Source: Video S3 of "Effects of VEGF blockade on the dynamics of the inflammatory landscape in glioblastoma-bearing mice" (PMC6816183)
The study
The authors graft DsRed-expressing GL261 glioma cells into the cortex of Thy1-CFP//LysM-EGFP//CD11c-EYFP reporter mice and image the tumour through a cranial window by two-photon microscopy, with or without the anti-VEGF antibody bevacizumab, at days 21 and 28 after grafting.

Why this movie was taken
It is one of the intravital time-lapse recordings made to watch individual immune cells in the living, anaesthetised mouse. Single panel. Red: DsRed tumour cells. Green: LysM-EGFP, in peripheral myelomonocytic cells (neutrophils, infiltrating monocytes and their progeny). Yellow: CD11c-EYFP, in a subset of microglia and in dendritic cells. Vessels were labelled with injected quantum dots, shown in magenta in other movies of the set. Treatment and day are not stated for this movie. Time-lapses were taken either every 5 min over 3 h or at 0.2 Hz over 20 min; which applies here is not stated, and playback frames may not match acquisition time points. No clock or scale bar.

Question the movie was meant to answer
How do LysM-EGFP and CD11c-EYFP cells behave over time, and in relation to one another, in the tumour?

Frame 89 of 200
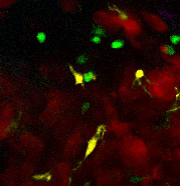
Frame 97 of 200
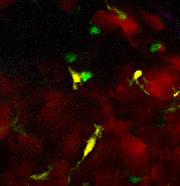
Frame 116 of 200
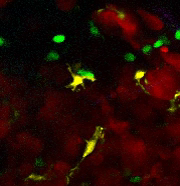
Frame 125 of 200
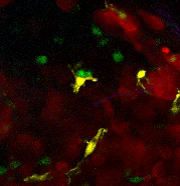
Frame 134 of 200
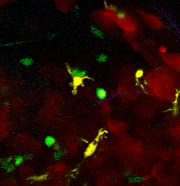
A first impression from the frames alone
A second crawler retraces the patroller's lane, leaves it beside the pair, crosses the band, stalls and reverses. Seen: the cell retained at the small DsRed body (86-97) can be linked from view to view to the dim crawler above the pair. It follows nearly the patroller's earlier track, probably somewhat faster (103-137). It then leaves the lane near the paired CD11c-EYFP cell's arm, climbs into the band (143-165), stops (165-171) and moves back toward the spread margin cell (177-192), before creeping off again. The patroller had continued straight past the same place. Inference: reversal after crossing shows that flow or drift alone does not set its direction. Attraction to the margin cell, repulsion or obstruction at the CD11c arm, or circumferential crawling on the vessel roof could all explain it.

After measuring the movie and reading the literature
Immune cell turns back while crawling inside vessel
In what is probably a blood vessel of a mouse brain tumour, one of two green immune cells followed by hand crept along, turned across the vessel, paused and crept part of the way back, which is known behaviour for such cells.

Of two slow LysM-EGFP crawlers followed in detail along the dark band, one reversed. Nothing available can test why: there is no flow measurement, cell-type marker, depth or perturbation, and no independent repeat.

The band is best read as a vessel lumen. Projecting green over time fills a tube about 33 px wide with passing cells and streaks, and a side branch enters beside the LysM-CD11c pair. Both crawlers are therefore probably leukocytes creeping on the inner wall.

The trajectory is largely real. The dim cell was followed from frame 92 to 197 with few gaps. It moved left at 1.45 px/frame, slowed from 142, turned across the band at 156-165, stalled at 165-171, moved back about 12 px by 192, then crept left again; lateral drift was under 1 px. Passing bright cells overlap it several times, but by eye it persists. The weakest link is a 4.6 px step at 185-186, over a third of the return, where the automatic tracker lost it; images show the cell stretching and its body following. Before that step the return is slower but still measurable.

Parts of the first description fail. The cell slid over the DsRed body and was not held there. Over the right-hand half it ran 8-14 px, about a cell diameter, nearer the lumen axis than the patroller, so the lane was parallel, not the same. The patroller faded and stepped inward beside the pair, with a tracking gap.

That drift alone does not set direction is supported. That the return is upstream is inferred from streak slant, assuming a top-to-bottom raster. The CD11c-arm idea is weakened: the patroller passed closer (9.4 px) without turning than the cell that turned (14.1 px), but that is one cell each. Attraction to the margin cell remains possible: the gap fell from 33 to 19 px, but no contact was clear and the crawler left.

Video S1 is the same recording. An automatic census found backtracks in 0 of 11 S1 and 1 of 6 S2 tracks, but missed the known case, so it gives no frequency.

The passages read, Fig. 7 and Fig. S2 show contacts and traffic, not reversals; Figs 1-6 were not opened. The nearest paper opened, PMC5742122, already describes patrolling monocytes making hairpins and moving against flow at 9-36 um/min; this cell, at roughly 19 um/min under assumed timing and scale, fits. What is left as new is only the place.

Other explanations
1. Attraction to the spread LysM cell at the opposite margin, about 12%. For: gap to its soma falls from 33 to 19 px (f168-192); its fine process points at the crawler. Against: no clear contact, the crawler left again at 191-197, and the margin cell's own centroid moves about 4 px over 150-200. Untested.
2. Repulsion or obstruction by the CD11c arm, about 5%. For: the turn follows closest approach. Against: the patroller came closer (9.4 against 14.1 px) and went on. With one cell per outcome this weakens but does not exclude it; the arm was also shorter or different then.
3. Passive effects at the side-branch confluence (flow disturbance, nudges by passing cells), about 10% as contributor. For: branch mouth about 40 px away; bright cells pass at 143 and 154. Against: the cell elongates in the direction of travel before moving (f155-157, f184-186), which looks active.
4. Identity swap, about 10%, mostly at 185-186. Against: images and the slower reversal before that step (171-184 vx +0.33±0.06).
5. Drift: lateral drift excluded for the reversal (at most 0.7 px). Slow focus change is visible and could explain the final fading; a depth component of the path cannot be excluded.
(Probabilities overlap; several causes can coexist.)

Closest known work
Nearest: PMC5742122 (opened in passages): patrolling monocytes crawl with or against flow; dermal and mesenteric circulation shows hairpins, loops and waves; 9-36 um/min. Same: slow firm crawling, sharp turn, speed range. Differs: monocytes identified, vessels not glioma. Left as new: only the place, one example in a GL261 glioma vessel.
PMC8485030 (opened in passages): microvascular patrolling independent of flow, looped; brain vessels mentioned; large vessels downstream without hairpins.
PMC4872227 (opened in passages): same group's earlier glioma model; LysM cells accelerate, arrest and contact others, 110 um/h; passages returned do not mention luminal reversal.
PMC10651737 and PMC10503216 (abstract openings only): leukocytes, including neutrophils, crawl against flow, involving ICAM-1 or ICAM-2.

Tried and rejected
First tracker seeds jumped to brighter passing cells; replaced by a brightness-penalised, reseeded track. S1 as a repeat: rejected, same recording. Automatic crawler census: failed its positive control (missed the S3 reversal), so not used as evidence of absence or frequency. Arm-tip repulsion: weakened by distance comparison, n = 2 cells. Lateral drift: rejected. Arm-tip segmentation jumps to the soma in some frames (e.g. f126, f173-174), so only frames 85-115 and 140-171 were compared. Literature search was ten or fewer queries of an open-access subset.

